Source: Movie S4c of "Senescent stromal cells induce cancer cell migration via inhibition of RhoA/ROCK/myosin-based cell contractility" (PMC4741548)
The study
The authors collect serum-free medium conditioned by human fibroblasts made senescent with bleomycin, put it on T47D human breast cancer cells, and test how the cytoskeleton and its regulators take part in the cells' response.

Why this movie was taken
It belongs to a set in which cells in senescent conditioned medium also receive a drug against actin or the Rho/ROCK/myosin II pathway; here most likely Y27632, a ROCK inhibitor. Cells were exposed to their medium condition for 24 h before live imaging. Single panel, phase contrast, 10x objective, no fluorescent marker. One frame every 15 min for 36 h (145 frames); the clock at top left shows hours and minutes. No scale bar.

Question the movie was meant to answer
How do the shape and movement of T47D cells in senescent conditioned medium behave over time when this pathway is inhibited?

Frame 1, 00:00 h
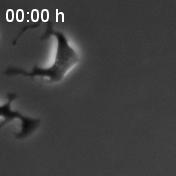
T47D cells come from a luminal breast carcinoma and usually grow as cohesive epithelial islands held together by E-cadherin junctions. Factors secreted by senescent fibroblasts, including IL-6, IL-8 and growth factors in other studies, can loosen such islands and promote motility. To crawl, a cell pushes its front out by Rac- and Arp2/3-driven actin assembly, grips the substrate through integrins, and pulls in its rear by Rho/ROCK-driven myosin II contraction. The drug here, probably the ROCK inhibitor Y27632, should weaken that contraction while sparing protrusion; in monocytes it lengthens the trailing end without changing mean speed (PMC4848558). The movie asks what shape and movement remain.

The cells have already had 24 h in their medium condition, so this is not an untreated baseline. They are spread and branched rather than packed in an island: the upper cell has a broad, thin body with a deeply concave edge between long, narrow arms, one ending in a small tip, and the lower one, partly out of view, joins a fan-shaped end to a branched stalk. The bright rims are mostly phase halo. Slender arms between adhesion sites fit poor retraction under low myosin activity. However, the drug-free companion cell in senescent medium is also spread with a concave edge at this time, while the cell in control medium is round, so the conditioned medium probably accounts for much of this shape. Open substrate lies beside them, so later frames can show whether they advance.

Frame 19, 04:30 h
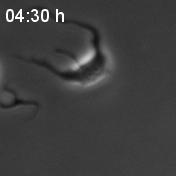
The upper cell is crawling, so the pathway block leaves protrusion and net movement intact. Its broad convex side acts as the front, probably a lamellipodium driven by Rac and Arp2/3, and the body has advanced by well over half its own width into open substrate while turning from facing straight away from its arms to a more oblique heading.

The rear does not come in as one piece. The concave edge bulged backward from about 01:45, and by 02:30-03:00 that bulge had become a third process, which then thinned between the two older arms as the body moved on. Probably part of the rear stayed attached and was drawn out, as expected when ROCK-driven myosin contraction is weak. The small-tipped end of the upper arm thinned and faded by about 01:15, probably by drainage or local retraction, but the rest of that arm persists and becomes the longer arm; the field shifted early on and the clock hides part of it.

The neighbouring cell lost its fan-shaped end, leaving a stalk with a fine curved thread, so that protrusion at least was short-lived. The drug-free companion cell in senescent medium also crawls while spread with arms over these hours, so none of this is specific to the drug.

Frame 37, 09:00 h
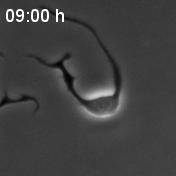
The upper cell keeps crawling and has turned until its front faces almost directly away from its arms. The front moved fastest between about 05:15 and 06:45, then more slowly, gaining roughly one body width. The broad crescent narrowed into a compact, convex front between two tails, so actin-driven protrusion, probably still Rac-dependent, persists in one sector.

The rear still fails to follow as a unit. The longer arm lengthens near the body as the body leaves, while its far end, partly under the clock, starts to pull in from about 06:30-07:00, much more slowly than the front advances. The third process was not simply pulled in: the body moved past its base, leaving it as a short, knobbed branch on the other arm. The thick junction there was then drawn into a narrow strand with swellings, probably trailing cytoplasm. This fits weak myosin contraction, though strong adhesion could also hold the tails.

The neighbour's hooked stalk barely changed, so not every process here is short-lived.

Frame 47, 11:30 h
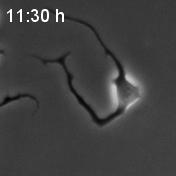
The upper cell has swung its front sideways by roughly a right angle, so it can repolarise as well as crawl under the pathway block. Protrusion died out over the side that had been leading and took over along the flank beside the longer arm, probably as Rac-driven actin assembly shifted there. The turn was mostly made by 10:15; the new front then narrowed to a point and was blunt again by 11:00.

Part of the old front became a tail. A pointed corner formed there by 09:45 and stayed almost in place while the body left, thickening into a dark elbow and then drawing out a new segment. A fixed, sharp bend suggests local adhesion, and the straight strands on either side suggest tension, from crawling or residual contraction. The cell thus adds to its tail as it moves, consistent with weak rear retraction. The longer arm no longer lengthens, because the body has moved partly back along it while its far end continues to pull in slowly.

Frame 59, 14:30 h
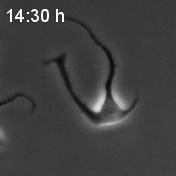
The upper cell has repolarised again, by about a right angle, and its front once more faces away from the longer arm. Until about 12:30 the old front only changed its outline. Between 13:00 and 14:00 protrusion spread along the flank toward the elbow, making one broad convex edge, and the former leading corner was left as a thin, curved process by 14:30. Actin assembly has probably shifted sectors once more.

The body took up the elbow and the short segment leading to it, opening the sharp bend into a smooth curve. My note that the cell adds to its tail was therefore too one-sided, since a tail segment can be reabsorbed. Meanwhile the longer arm's thick junction is drawn out behind the body while its far end retracts by roughly half a body width, so the arm is extended at one end and shortened at the other.

The shorter arm's far end swelled into a fan and then narrowed as its fine tip shortened. That could be local protrusion or cytoplasm flowing outward, so the arms remain active, not merely abandoned tails. Another cell's edge appears below the neighbour by 14:00.

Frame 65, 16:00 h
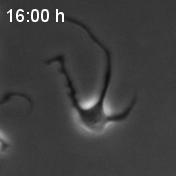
The upper cell keeps crawling, but its front has narrowed and veered toward the shorter arm. Protrusion dies out beside the curved process and persists in a compact, convex sector, which gains perhaps a third of a body width. Actin assembly has probably contracted into that sector.

The former leading corner is now a true third tail. Its tip stays almost in place while the body moves off, and a notch opens at its base from about 15:00. The process thickens as it separates, so cytoplasm is being left in it, again pointing to local adhesion and weak retraction.

The longer arm loses its S-shaped bend and runs nearly straight from one corner to the body. It is probably under tension, with part of it freed from the substrate. The shorter arm, smooth at first, thins and gains a row of knobs along its outer side, starting near its far end around 15:00. These could be small lateral protrusions or cytoplasm beading as the arm drains. Without a label for actin or membrane, phase contrast cannot tell.

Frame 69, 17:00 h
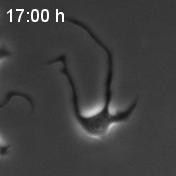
The upper cell keeps moving away from its arms, but the front has slowed while the rear edge of the body comes forward. The concave edge between the two older arms advances clearly farther than the front and widens, so the body becomes shallower and broader. Residual contraction could draw this edge in, or cytoplasm could simply be flowing forward; either way, the body's rear can follow while the arms stay anchored, and both arms are drawn out slightly.

The body also shifts back toward the third process. The gap between that process and the longer arm narrows, and the process is thicker near its base while its tip hardly moves, so the body is probably feeding cytoplasm into it or starting to reabsorb it.

Most of the shorter arm's knobs vanish by about 16:30, leaving one near its far bend. They were therefore transient, and steady draining is a less likely explanation. Another cell's dark tip enters from the side of the neighbours by 16:45, so motility is not confined to this cell.

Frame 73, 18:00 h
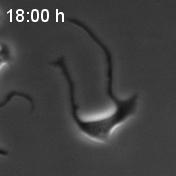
The upper cell is shifting cytoplasm into its third process, turning what looked like a tail back into part of the body. From about 17:30 the process broadens and darkens, so it is probably thickening. The notch on its front side opens into a sloping edge, while its tip barely moves. This favours filling over retraction from the tip. New protrusion may follow there, but it has not yet advanced past the old tip.

The longer arm's base slides onto this refilled region, widening the concave edge between the older arms. Straight until 17:30, the arm then bends just above its base, suggesting a local adhesion holds the part beyond the bend. The original front still creeps forward as a blunt point, so the body is being stretched between two sectors, perhaps because weak contraction lets both persist.

The shorter arm loses its last far knob and its end process shortens, so limited retraction continues there. Near the neighbours, the entering cell shows more of its body, with a bright rim that may mark thickening or rounding.

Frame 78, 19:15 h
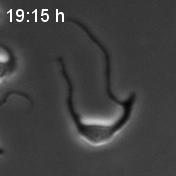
The upper cell is returning to a single front, as the third process loses the bulk it had just gained. Between 18:15 and 18:45 the rear concave edge spreads into its base and its outer side draws in slightly, leaving a dark, narrow band with a nearly fixed tip. My suggestion that the process was becoming body again, with protrusion to follow, now looks wrong: the filling was transient. Its cytoplasm probably flows back toward the central front, drawn by protrusion there or squeezed by residual contraction.

The notch beside that front fills from about 18:30, probably by local actin assembly, and the blunt point becomes a rounded, more symmetric edge that advances only a little. The longer arm's base slides farther along the process, so the arm's lower bend sharpens.

The shorter arm's end fan collapses by 18:45, leaving a thin tip hardly displaced, so drainage or local retraction fits better than wholesale detachment. The entering cell keeps advancing into view, with a bright, probably thick centre.

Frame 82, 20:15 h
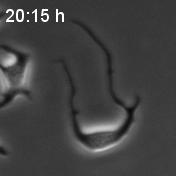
The upper cell is gliding forward slowly, with its rear edge keeping pace while the arms stay behind. The front gains only a small fraction of a body width, partly blurred by slight image drift, and its blunt V fills out into a smoother convex edge toward the third process, probably through local actin assembly. The third process keeps thinning, and its junction with the longer arm becomes a slender Y-shaped fork, so drainage continues while the tip holds.

The shorter arm's inner corner sharpens into a side spur by 19:45, left on the arm as the body moves on. A small adhesion could hold it there, or it could be a small lateral protrusion.

The entering cell spreads from a rounded outline into an angular one, and its lower edge reaches the hooked stalk at about 19:45-20:00. The stalk then thickens abruptly. The two may have touched, or the stalk may belong to this cell and be receiving its cytoplasm. Spreading makes whole-cell rounding, which I suggested earlier, unlikely.

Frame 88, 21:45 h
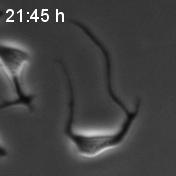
The entering cell is now crawling away from the hooked stalk and pulling out a tail, much as the upper cell does. Its lower end fills the junction with the stalk until about 20:45-21:00, then narrows into a thin strand ending in a dark, forked foot. Meanwhile its opposite side becomes a broad convex edge, probably a new actin-driven front. The continuous strand favours the stalk being part of this cell, though two joined cells remain possible. The foot stays nearly fixed, so poor retraction of an adherent rear is not peculiar to the upper cell.

The upper cell shifts its front toward the shorter arm. By 20:45 a pointed corner juts from that arm's base, and it persists as a bend, probably at a new adhesion. The central front then bulges slightly beyond it, while the edge toward the third process hollows, so protrusion has probably weakened there. The shorter arm loses its inner spur by 20:45 and thins, and its faint tip hardly moves, suggesting drainage. The spur was therefore transient.

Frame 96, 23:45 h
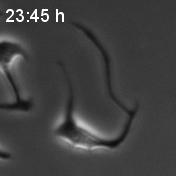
The upper cell is moving its bulk, and now its protrusion, toward the base of the shorter arm. The body's corner there darkens and thickens by 23:00, the arm's base fills into a cone by 23:30, and a new point extends outward beyond it by 23:45. Actin assembly has probably restarted in this sector. The opposite side drains into a dark, curved band and the Y-shaped fork thins, so cytoplasm is probably flowing across the cell.

The longer arm changes at its far end. Its slow retraction has all but stopped, and from about 22:15 the stretch behind its tip darkens and widens while the part nearer the body stays thin. Cytoplasm is probably collecting there, possibly from the retracted end.

The former central front has stalled and drawn back slightly. From 22:30 its smooth edge breaks into shallow inward arcs between small points, and more arcs appear by 23:45. Such scallops fit a non-protruding edge stretched between local adhesions, so some tension, perhaps residual contraction, remains.

The neighbour keeps crawling away and lengthens the strand behind it. Its foot loses its fork by about 23:00 but stays far behind, so limited local retraction accompanies a rear that still holds.

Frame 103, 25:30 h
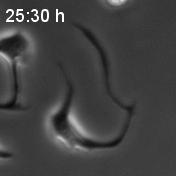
The upper cell has turned again, and the base of the shorter arm is now its front. The outward point there briefly thins, then from about 24:30 the hollow between it and the arm fills, making a broad convex edge by 25:00. Actin assembly has probably spread along this flank while cytoplasm flows in, darkening the body. The old front yields from its far end: a fine thread, probably a retraction fibre, marks the point between two arcs at 24:15-24:30, and the far arc is lost by 25:00 as that side narrows into a curved tail. Local adhesions thus release one by one, and rear retraction is slow but not abolished. The fork's free tip shortens too. The longer arm's outer stretch keeps thickening behind a nearly fixed tip, so this tail is gaining material, not simply draining.

The neighbour's foot drains to a thin point as strand and stalk merge into one curve, and by 25:30 its body bulges toward the upper cell.

A round, bright cell passes at 25:15-25:30, too fast for crawling, so it is probably detached and floating.

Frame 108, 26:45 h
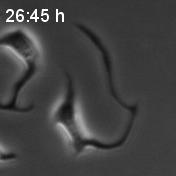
The upper cell loses its newest front almost as soon as it forms. From about 26:15 the broad convex edge toward the neighbour shrinks to a corner, and the body shifts along the shorter arm. That arm thickens near the body and loses its kink, and its faint tip shortens, most clearly after 26:15. The arm is probably being reabsorbed as cytoplasm flows in, though draining could also make the thread hard to see. On the old front, one point of a shallow arc disappears after 26:00, while the other stays as a short spike between hollow edges, probably held by local adhesion. The longer arm hardly changes, so retraction remains piecemeal.

The neighbour turns toward the upper cell. Its convex front advances steadily, probably by actin assembly, without visible contact. It carries the strand's upper end sideways, while the lower end stays at the stalk. The strand tilts, thickens and bends, so cytoplasm probably enters it, and the anchored rear still does not follow.

The round cell is gone by 25:45, consistent with floating.

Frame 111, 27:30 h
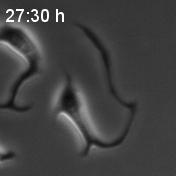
The upper cell is gathering its bulk into a compact body at the base of the shorter arm and leaving the old front behind as a strand. The body moves up the arm while the arm's faint tip hardly shifts, so the arm is shortened mainly by being taken up, which supports reabsorption over simple draining. The corner toward the neighbour is lost, and the hollow edge beside it lengthens as the body's lower part narrows.

The spike left on the old front becomes a slender branch of a Y-shaped junction. A small sideways foot at its tip at 27:15 is gone by 27:30, when the junction and tip shift toward the third process. An adhesion there has probably partly released under tension. The longer arm stays anchored.

The neighbour's front toward the upper cell has stalled, so its steady advance did not last. Its bulk and rear edge shift the other way, while the strand's upper end thickens and bends more, probably receiving cytoplasm.

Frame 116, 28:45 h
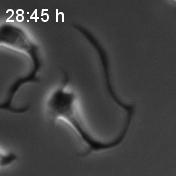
The upper cell has stopped taking up the shorter arm and is shifting its bulk sideways, toward the neighbour. Its body stays pointed into that arm until about 28:00. From 28:15 it widens on the neighbour's side, and by 28:45 it is blunt, with the arm left as a faint thread whose tip hardly moves. Reabsorption was therefore only partial. Protrusion has probably resumed on that flank, though thickening as cytoplasm gathers in the body could also explain the rounder outline.

On the far side, the Y-junction slides toward the third process, quickly by 28:00 and then slowly. It thickens while the spike swings round, lengthens and fades. The spike is probably now a retraction fibre pulled from a holding tip, so its adhesion had not let go. The longer arm stays anchored.

The neighbour's bulk keeps moving away from the upper cell. By 28:45 much of its former front has narrowed into a longer, kinked tail with a small spur at the bend, so this cell too has turned a front into a trailing process.

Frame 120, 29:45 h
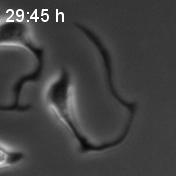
The upper cell has refilled the shorter arm, so its rounding at 28:45 was a pause in that direction, not a new front toward the neighbour. Until 29:30 the body stays compact with the arm as a faint thread. By 29:45 it tapers into the arm almost to its old tip, while the flank toward the neighbour has not advanced. Cytoplasm has probably flowed quickly along an arm that was still anchored, perhaps with new actin assembly.

At the rear, the faint retraction fibre thickens from 29:00 and merges into a pointed junction, which shifts toward the fibre's former tip. That fits a tip that was still holding. The longer arm hardly changes.

The neighbour forms a dark corner near its body, probably at an adhesion. Its strand's lower end slides along the stalk, mostly between 29:15 and 29:30, and becomes straighter and nearly perpendicular. It is probably under tension, so rear attachments can shift without letting go.

Below, another cell extends its tip farther into view.

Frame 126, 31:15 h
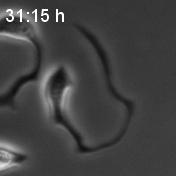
The upper cell has moved its bulk up the shorter arm, swallowing it into a compact, diamond-shaped body. The arm's tip advances little, so the cell is mostly filling an existing process. From about 30:45 the flank facing the longer arm bulges out, perhaps through new actin assembly, while the part behind narrows to a neck. A blunt corner emerges on the neck's outer side, possibly a new adhesion holding as the body leaves. The pointed rear junction loses bulk by 30:15, and the strand between it and the neck later thickens, so cytoplasm probably passes forward through it. Beyond the junction, the rear strand thins, but the longer arm stays anchored.

The neighbour's dark corner was transient, gone by 30:00. As its body moves away, the strand's lower end slides farther along the stalk and thickens into an oblique tail. The stalk's free end shrinks to a small spur, mainly after 30:30, probably by release and reabsorption. Slow, piecemeal rear retraction therefore persists.

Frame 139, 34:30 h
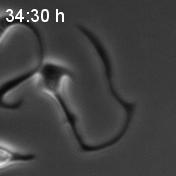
The upper cell has broadened its front toward the neighbour and met the neighbour's strand. The body stops pushing along the shorter arm, gains corners by 32:15, then extends one corner sideways, reaching the strand's elbow by 34:00, probably through actin assembly there. By 34:30 this corner is blunter, with little overlap. The strand had moved closer and become sharply angled before contact, so tension or the neighbour's own movement shaped it too. Phase contrast cannot show whether an E-cadherin junction formed.

Behind, the blunt corner on the neck partly gives way. The strand is kinked at 33:00 but nearly straight by 33:30, with a swelling and a faint outer fibre. The cytoplasm has pulled off the adhesion I proposed there, probably under tension, but the fibre suggests that a thin attachment remains. The longer arm's tip still holds, and the rear junction rounds into a curve.

The neighbour moves out of view, thinning its strand and leaving a hooked process where I had described the stalk end as being reabsorbed. The cell below lengthens its tip into a slender process.

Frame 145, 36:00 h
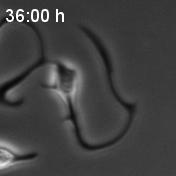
The upper cell has moved its bulk away from the neighbour, by almost one body width, but has not let go. As its near side withdraws, a thin link remains to the neighbour's elbow, clear by 35:30, and the elbow is drawn toward the cell by more than half a body width while the longer arm and rear junction stay still. The contact therefore probably carries tension, perhaps through E-cadherin, although phase contrast cannot identify the adhesion. The reversal could reflect contact inhibition of locomotion. A second short process, left from 35:00 at the receding lower corner, suggests a local substrate adhesion.

The hollow flank facing the longer arm fills into a squarer, paler body, probably through actin assembly and spreading. Behind, the outer fibre becomes a short spur that bends the strand until about 35:30. The strand then straightens, but the spur remains, so this small adhesion persists. The longer arm's tip stays in place, with its outer stretch about twice as dark as at 18:00.

After 36 h, protrusion and repolarisation persist while retraction remains piecemeal. This fits ROCK inhibition, but the drug-free companion cell in senescent medium also crawls, turns and keeps a trailing tail, so a persistent tail alone does not show the drug's effect. What differs is degree: that cell keeps a bulky body with one tail of one to two body lengths, while this one has thinned into a small body with tails many body widths long.

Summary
A crawling cell pushes out its front by actin assembly, grips through adhesions and pulls in its rear with myosin II. In this movie the first step persists while the last is piecemeal, which fits low contractility. At 00:00 the upper T47D cell is already branched. By 04:30 it has advanced into open substrate, leaving arms behind. It turns its front by roughly a right angle at about 10:15 and again by 14:00, and a former leading corner becomes a third tail by 16:00. By 21:45 the body is stretched between long arms. It then shifts its bulk to the base of the shorter arm, compacts there by 27:30, and takes up much of that arm by 31:15. The longer arm's far end pulls in by about one body width between roughly 07:00 and 22:00, then holds while the stretch behind it thickens. The cell reaches a neighbour at about 34:00, then withdraws, keeping a thin link at 36:00. Retraction is slow but not abolished: processes shorten, drain or are reabsorbed. The neighbour also trails tails.

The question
Under this condition, probably senescent conditioned medium plus Y27632, the cells stay elongated, branched and motile for 36 h. They make new fronts and turn repeatedly, but their rears do not follow as a unit, so the cell body becomes small and the tails span many body widths (16:00, 21:45, 27:30, 36:00). The movie answers the descriptive question clearly for one fully visible cell, and only partly for the population, because the neighbours are cut off. The companion movies, one main cell each, narrow the interpretation. In control medium the cell stays round for 36 h, so elongation probably comes from the senescent medium. In senescent medium without drug the cell also crawls, turns and keeps a trailing tail, so a tail alone is not a drug effect; the difference here is a thinner body with longer and more numerous tails. This fits ROCK inhibition, and Y27632 lengthens trailing ends in monocytes (PMC4848558), but one cell per condition cannot prove it. The CT04 cell is a spindle with a bright, thick body and one or two short processes, and the blebbistatin cell has many branched arms, so the drugs need not look alike.

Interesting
1. The upper cell reverses along its own arm (25:30–31:15). A held tail may act as a track or a reserve of membrane and cytoplasm. The reversal is clear; that the arm guides it is a guess. The drug-free companion cell also moves its bulk into its tail and back out (about 18:30–22:00), so this behaviour probably does not need ROCK inhibition. Cutting the arm by laser before reversal, or patterning the substrate, would test guidance.

2. Processes fill and drain without much tip movement, as in the third process (17:30–18:45) and the outer stretch of the longer arm, which roughly doubles in darkness between 18:00 and 33:00 while the part nearer the body stays thin. Cytoplasm probably shuttles through tubes held at the tip, perhaps supported by microtubules. I am moderately sure of the shuttling and unsure of the microtubules. A cytoplasmic dye with tubulin and paxillin markers, plus low-dose nocodazole, would test both.

3. The link to the neighbour holds as the cell withdraws, and the neighbour's elbow is drawn along (34:30–36:00) while the cell's rear attachments stay still. The contact probably bears tension, even with contraction probably reduced; whether it uses E-cadherin is unknown. E-cadherin imaging, laser severing and function-blocking antibody would test this, with many encounters scored for contact inhibition of locomotion.

